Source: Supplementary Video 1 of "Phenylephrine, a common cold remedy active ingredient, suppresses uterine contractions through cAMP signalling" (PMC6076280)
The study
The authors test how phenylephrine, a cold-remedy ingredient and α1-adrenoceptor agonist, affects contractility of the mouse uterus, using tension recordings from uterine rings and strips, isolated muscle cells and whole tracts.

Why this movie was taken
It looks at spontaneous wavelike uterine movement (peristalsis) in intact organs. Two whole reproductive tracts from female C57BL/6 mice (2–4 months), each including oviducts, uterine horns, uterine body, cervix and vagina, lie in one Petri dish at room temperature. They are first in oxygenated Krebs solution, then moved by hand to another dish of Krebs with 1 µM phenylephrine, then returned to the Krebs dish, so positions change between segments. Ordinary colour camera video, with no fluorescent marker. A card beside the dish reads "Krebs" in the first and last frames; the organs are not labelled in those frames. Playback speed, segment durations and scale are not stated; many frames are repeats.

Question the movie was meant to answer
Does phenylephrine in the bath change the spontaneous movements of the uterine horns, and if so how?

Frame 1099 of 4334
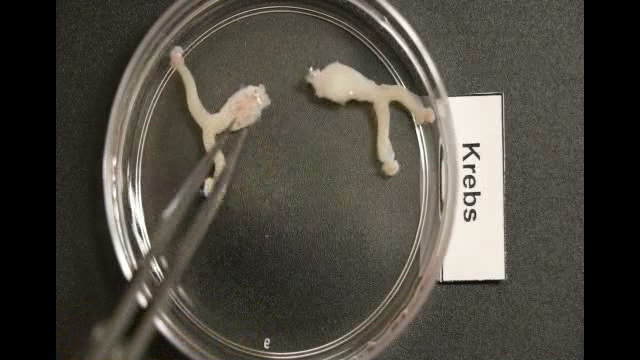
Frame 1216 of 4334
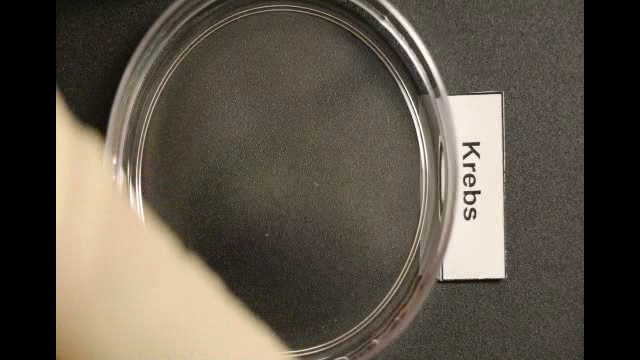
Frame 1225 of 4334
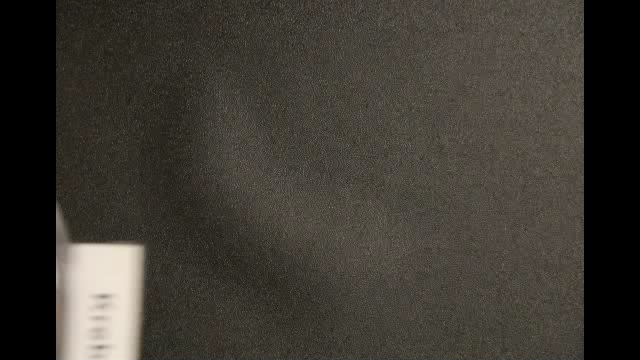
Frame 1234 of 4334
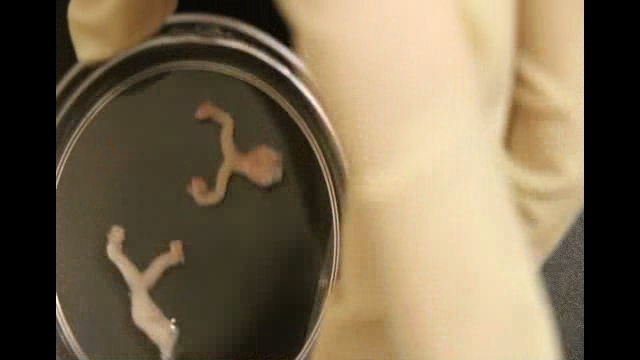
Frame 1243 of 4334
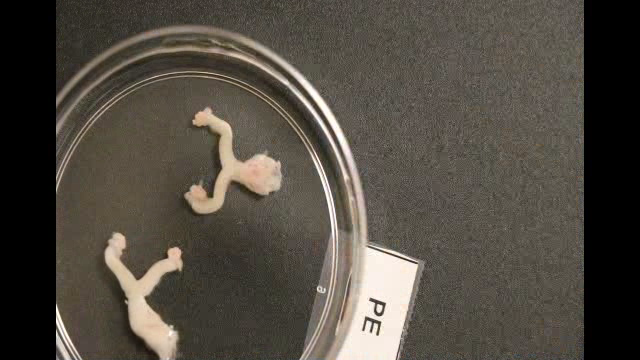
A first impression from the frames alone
Transfer order gave the two organs different exposures, which may explain their unequal relaxation and recovery. Seen: the spotted vagina and the bubbles suggest which tract is which across dishes. The spotted tract leaves Krebs first (around 1099) while the paler one is still there at 1114. The paler Y-shaped tract is gripped first in PE (2494) while the spotted one is still lying there. Inference: if each went straight into the next bath, the paler tract entered PE later and left earlier. Its larger lengthening on camera could mean it was caught earlier in the response, and its earlier return of movement could reflect shorter exposure and longer washout. The difference need not be biological, such as estrous stage. Cuts and held frames prevent timing.

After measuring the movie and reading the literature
Transfer order is real but seems too small
Two mouse wombs changed order between baths, but on screen the timing gap is only about 5% of their time in the drug, which seems too small to explain why one relaxed more slowly and then moved much more after washout.

First, what could not be tested: no clock, no other movie and no repeat with the order swapped. Everything below is two organs in one film.

The question is whether handling order, rather than biology, made one uterus lengthen more in phenylephrine (PE) and move sooner after washout.

The observation holds in both transfers. The red-spotted tract leaves Krebs first, gone by 1113, and the pale one by 1153. In PE the order reverses: pale gone by 2521, spotted by 2545. Colour ranks the tracts the same way in every dish.

The effect is small. On-screen gaps are about 40 and 24 frames in roughly 1400, so exposures differ by about 5%. Fig. 8g, matched by eye, makes the gaps a few seconds. Cuts while the dish is empty would affect both organs alike. A hidden cut between the two transfers would matter. The pale pose argues weakly against one at entry, since that organ was then quiet; nothing tests it in PE.

'Pale was caught earlier' fits poorly. Both organs open the PE view shorter than in late Krebs (137 against 153 px; 118 against 127), so neither was already lengthened. The pale tract then relaxes more slowly: about fourfold by tip-to-tip length, about 2-2.5 fold by area. A 40-frame shift does not match the curves; a twofold slowing does. Shifts above 200 frames also fit, but mostly on the spotted plateau.

Some checks went against my first reading. Length gain over late Krebs is about 10% spotted and 31% pale, but area gain is equal (12.0 and 12.6%), and the two spotted horns alone gain 33 and 14%. 'Pale lengthened more' is therefore only partly real. Recovery onset is also less separate than it looked: pale curls by 2825, before forceps touch it, and the spotted lower horn shifts slightly by 2873-2889, with a clear curl at 2953-2969.

The firmest difference is activity after onset. In 2961-3249 the pale box changes by 2028 pixels per step and the spotted by 160; in 3249-3601 by 1273 and 300; in the first Krebs by 983 and 741. The spotted upper horn is near still until about 3257. A 24-frame head start is unlikely to leave a gap lasting hundreds of frames.

Best reading, by inference: ordinary differences between organs, with handling, placement and diffusion uncontrolled. Rodent uterine activity is known to vary with cycle stage, but none is given for these organs. The paper discusses neither transfer order nor the two organs separately. The caution is fair as a design point; as an explanation it is not supported.

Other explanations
(a) Transfer order explains the difference (first reader): about 12%. For: order does reverse, giving pale the shorter exposure and longer wash. Against: gap size, shared starting state, persistent wash difference. It needs an undisclosed cut between the two organs' transfers; cuts while the dish was empty (1153-1217, 2545-2750) affect both alike.
(b) Handling, placement and diffusion: about 18%. For: both organs are shorter on entering PE than in late Krebs, as after a handling contraction; depth, stirring and friction are uncontrolled; forceps touched the pale horn at 2833-2849 and the spotted vagina at 2857. Against: pale curled before the touch.
(c) Measurement: about 5%. Curl, foreshortening, dish rim and contact between tracts bias lengths and boxes. Equal area gain shows the larger pale length gain may be partly this. Slower pale rise survives in area, so it is not all measurement.
(d) Identity swap: under 3% (colour ranking and bubbles persist).

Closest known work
Nearest: PMC6076280 (source, opened): same film and PE effect; it pools organs and compares neither the two organs nor transfer order. Nearest elsewhere: PMC12949145 (opened, passages): rat uterine electrical event interval varies with cycle stage (40.2 s dioestrus v 60.5 s metoestrus); same idea that organs differ by stage, but rat, in vivo, electrical, no PE. PMC3598482 (opened, passages): says rat spontaneous contraction is greatest at the oestrus stage; different relaxant. PMC11309437 (opened, passages): suppressing the cycle alters rat uterine contractility; no adrenergic drug. PMC8599363 (opened, passages): mouse uterine-slice peristalsis by area change; disease model, no PE. What is left as new: only a description of unequal PE relaxation and recovery in two whole mouse tracts, cause unknown.

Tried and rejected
Fourfold slower relaxation and threefold larger gain from tip-to-tip length: narrowed, because area gives about 2-2.5 fold and equal gain, and horns within an organ vary as much. Recovery-onset gap of at least 120 frames: withdrawn, because the spotted lower horn already shifts slightly at 2873-2889, though forceps had just touched that tract. Shift fits at 200 frames or more: fit well, but mostly overlap the spotted plateau. Total skeleton length: noisy, replaced. Wash boxes: the pale horn enters the spotted box before about 2961, so smaller boxes were rerun. Phase correlation for cuts: only sub-2 px shifts at 2009 and 2417 in the PE view, looking like bumps. A 24-frame noise period reflects encoding and cannot certify a clock. Pale pose as entry clock: weak, organ quiet and forceps in the box. Repeated source frames cannot be tested at every eighth frame.

